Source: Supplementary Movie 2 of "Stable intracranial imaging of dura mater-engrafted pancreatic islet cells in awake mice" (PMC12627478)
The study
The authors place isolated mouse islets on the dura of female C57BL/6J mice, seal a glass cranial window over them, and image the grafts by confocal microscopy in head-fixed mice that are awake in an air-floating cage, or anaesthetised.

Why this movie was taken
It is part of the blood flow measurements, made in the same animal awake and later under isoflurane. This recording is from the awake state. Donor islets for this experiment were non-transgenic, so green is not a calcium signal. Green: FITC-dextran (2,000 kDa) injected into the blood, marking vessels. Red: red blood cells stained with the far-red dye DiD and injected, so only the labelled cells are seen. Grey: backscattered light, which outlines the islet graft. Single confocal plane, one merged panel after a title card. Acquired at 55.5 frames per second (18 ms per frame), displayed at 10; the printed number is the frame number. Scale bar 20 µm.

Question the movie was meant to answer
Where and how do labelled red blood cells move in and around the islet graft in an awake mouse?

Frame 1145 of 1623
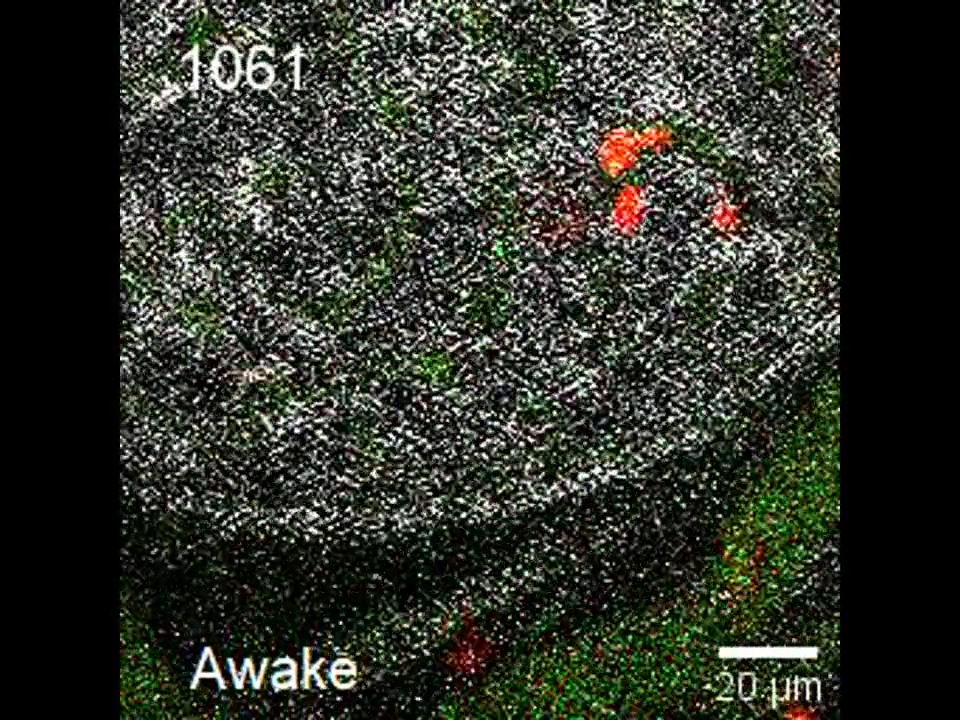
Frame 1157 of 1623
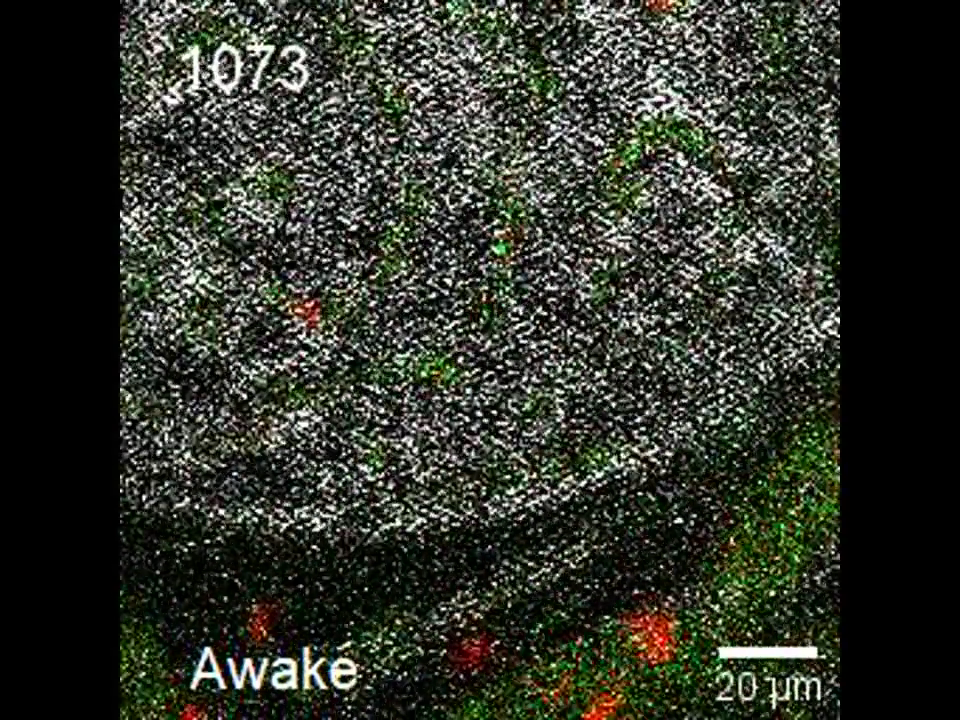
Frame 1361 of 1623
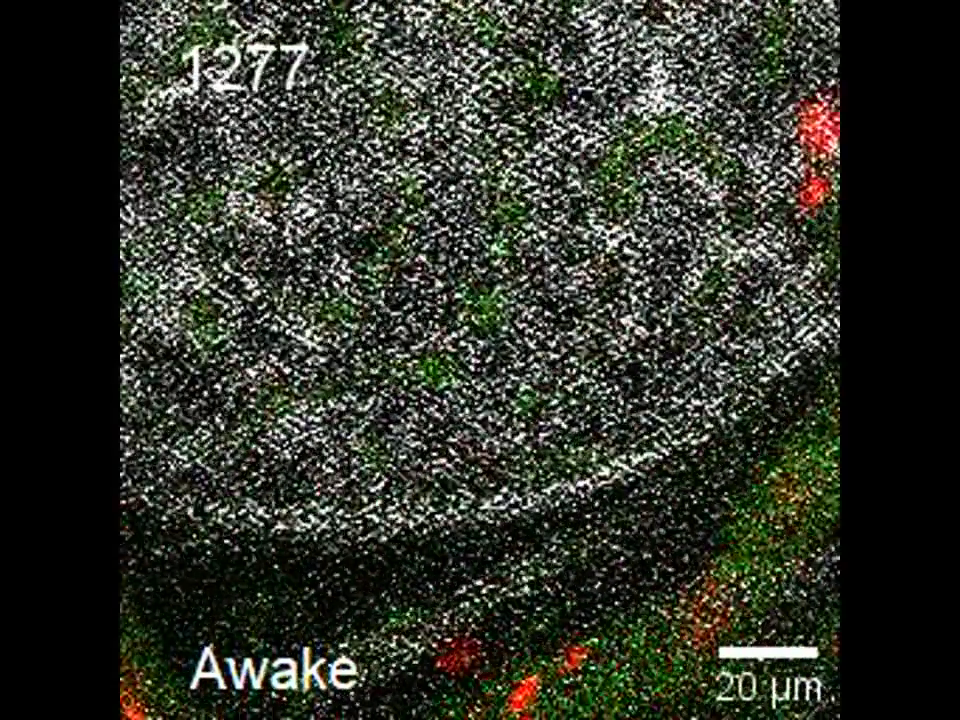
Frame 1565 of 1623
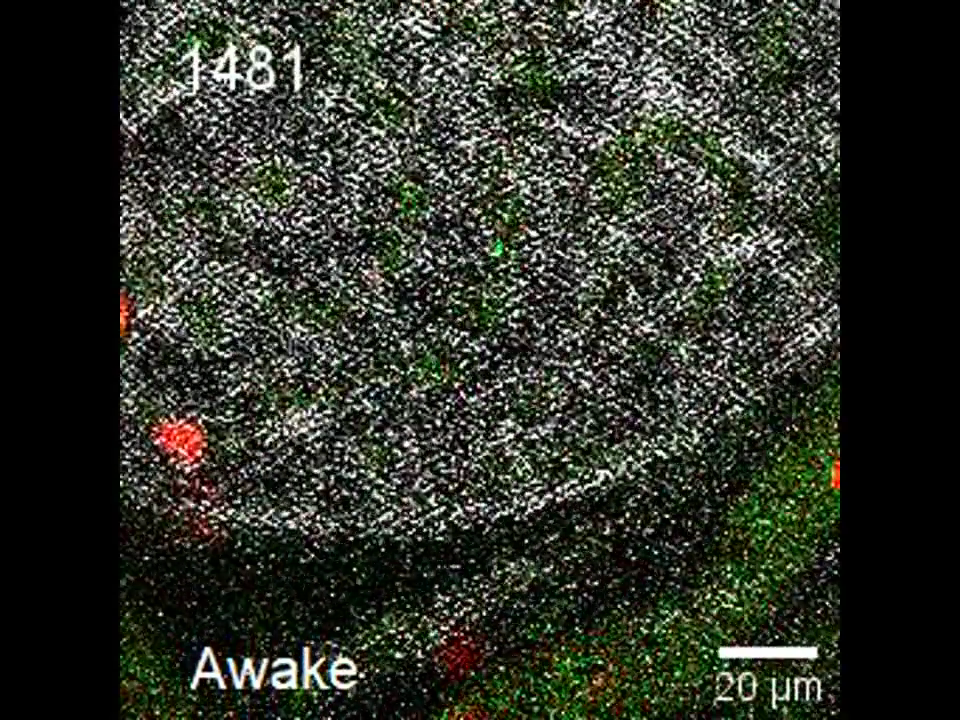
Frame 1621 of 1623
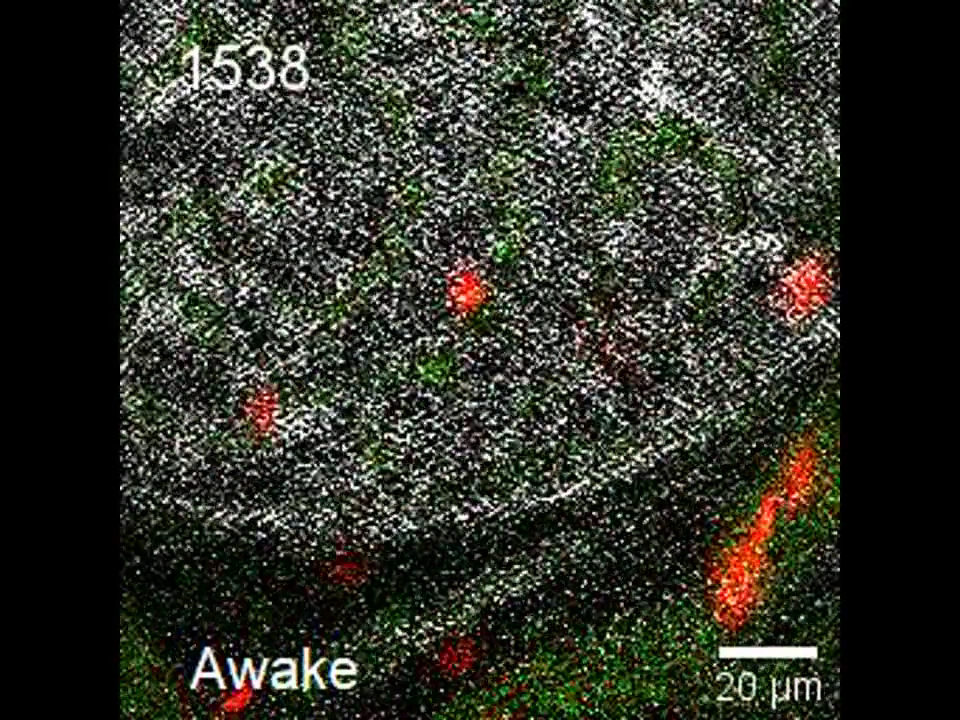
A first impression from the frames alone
Flow slows, then roughly doubles within about 0.7 s in two graft capillaries. From the tracked notes: border cells fell to about 0.5 mm/s at counters 1322-1367 and then ran at 1.0-1.1 mm/s from 1403 to 1466, without reversing. Cells in the central segment also went from 0.12-0.18 to about 0.47 mm/s. Later border speeds returned to 0.7-0.9 mm/s. Inference: a shared upstream cause such as arteriolar tone, arterial pressure or a movement of the awake mouse. The central trend rests on few cells, and tilt of a vessel can bias in-plane speed. If real, the graft circulation changes with the animal's state on a sub-second scale, which averaging would hide.

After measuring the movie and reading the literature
Blood cells in islet graft suddenly double speed
In one awake mouse, blood cells in a capillary loop of an islet graft slowed to about 0.5 mm/s for almost a second and then ran at about 1.05 mm/s, and a few cells in two other capillaries changed the same way, but too few to prove a shared cause.

What could not be tested comes first. Speed in the neighbouring dural vein could not be read, there is no second awake recording (Movie 1 is the same one), the isoflurane film is unusable at 54 ms steps, and heart rate, pressure and movement were not recorded. One test went against my first reading: the dim vessel beside the border, flowing the other way, is most likely the upstream leg of the same looping capillary. Sixteen pairs of a dim cell leaving and a bright cell entering at the right end fall within five counters, from 26 dim cells, against about four by chance. Its close agreement with the border (r 0.83) therefore confirms the measurement, not a drive shared between vessels.

The observation itself stands. In the border capillary 13 of 13 links (4 cells) ran at 0.41-0.59 mm/s in counters 1322-1371, and 4 of 5 links ran at 1.01-1.09 mm/s in 1403-1470; the fifth read 0.51. A correlogram that needs no linking gives 0.49 and then 1.06 mm/s. The upstream leg was fast by 1394, so the rise took at most about half a second. Since the two legs flow in opposite directions yet change together, sliding of the tissue is excluded; registration and focus were stable.

Whether other vessels share the change is less sure. The central segment had its slowest passage at 1372 and its fastest at 1420, one cell each, with 0.26 mm/s at 1390 when the loop was already fast. In the upper-left capillary two slow-window cells and one fast-window cell differ in their first step (0.10-0.14 against 0.47 mm/s), but later steps looked ordinary and the whole transit changed only about 1.5-fold. Over the movie, border speed correlates with central (r 0.53, p 0.052; 0.51 without the event, n 9) and upper-left (r 0.57; 0.27 without the event). I put a shared upstream cause at 55% and a local event at 30%. The physiological trigger is untested.

The paper pools velocities by segment and plots none against time (Fig. 3; text; Supplementary Information). Rapid speed changes in capillaries of awake cortex are known (PMC9191662). What remains is one example in an islet graft, and a caution: in this capillary, a speed taken from one cell could be twofold off depending on the moment.

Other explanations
1. Local event in the border loop or one feeder (plugging, pericyte tone, branch redistribution), with chance agreement in the two sparse vessels: about 30%. For: only a few event cells elsewhere; weak covariation without the event. Against: both other readable vessels changed the same way.
2. Dropped or unevenly timed frames: about 7%. Burned-in counters cannot exclude it. Against: unequal ratios (about 2.1 border, 3 central), central still slow at 1390; but those rest on single cells. My earlier 3-5x upper-left ratio is withdrawn.
3. In-plane tissue sliding: under 2%. Registration moves no more than 0.21 µm per 0.54 s bin, against cells moving 26-59 µm per step; the two opposite-flowing legs change in the same sense, which sliding cannot do, even if they are one vessel.
4. Focus shift or tilt: about 3%. Bin correlation unchanged in the event (green 0.97, grey 0.94); frame-level grey correlation 0.859 slow, 0.856 fast, SD 0.004, a small dip against us but within noise.
5. Mislinking or aliasing at 54 ms: about 3%. Link-free correlogram agrees; the 1463 link does not.

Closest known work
PMC9191662 (opened), nearest: awake mouse cortex at 1 kHz; 'substantial fluctuations in flow velocity for many capillaries', occasional reversals. Same: rapid capillary speed changes in awake mice. Left as new: that they occur in an islet graft capillary on the dura, with hints of agreement in two others.
PMC4181491 (opened): most dural vessels constrict about 11% in locomotion; a possible cause, no capillary speed.
PMC11931294 (opened): locomotion-linked haemoglobin decrease in draining and meningeal veins; no red cell tracking.
PMC8142941 (opened): red cell tracking in native islets under ketamine/xylazine; no time series in the passages read.
PMC10378168 (opened; one passage): cites red cell recordings from 391 native islets; no temporal covariation there.
PMC12361817 (abstract only): slower vasomotion, 0.05-0.25 Hz, awake brain. PMC9259887 (abstract only): islet pericytes regulate local flow.

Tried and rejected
Counterflow vessel as an independent channel: rejected, most likely the same vessel upstream. In a check I had hand-pruned its links, dropping ambiguous ones and those at 20 and 1379; keeping all 40 gives r 0.83 (n 33), 0.78 without the event, 0.61 with a 30-counter window. Bright cells leaving left and returning as dim: no excess (0.375, null 95th percentile 0.417). Dural vein speed: no stable peak. Isoflurane: 41 links in one vessel, CV 0.28, many ambiguous pairs. Negative autocorrelation at 0.8-1.5 s (-0.57) suggests no rhythm I can defend, since the event itself probably dominates it. The resident dim red spot drifts about 6 µm over the movie while tissue registration does not; not pursued.

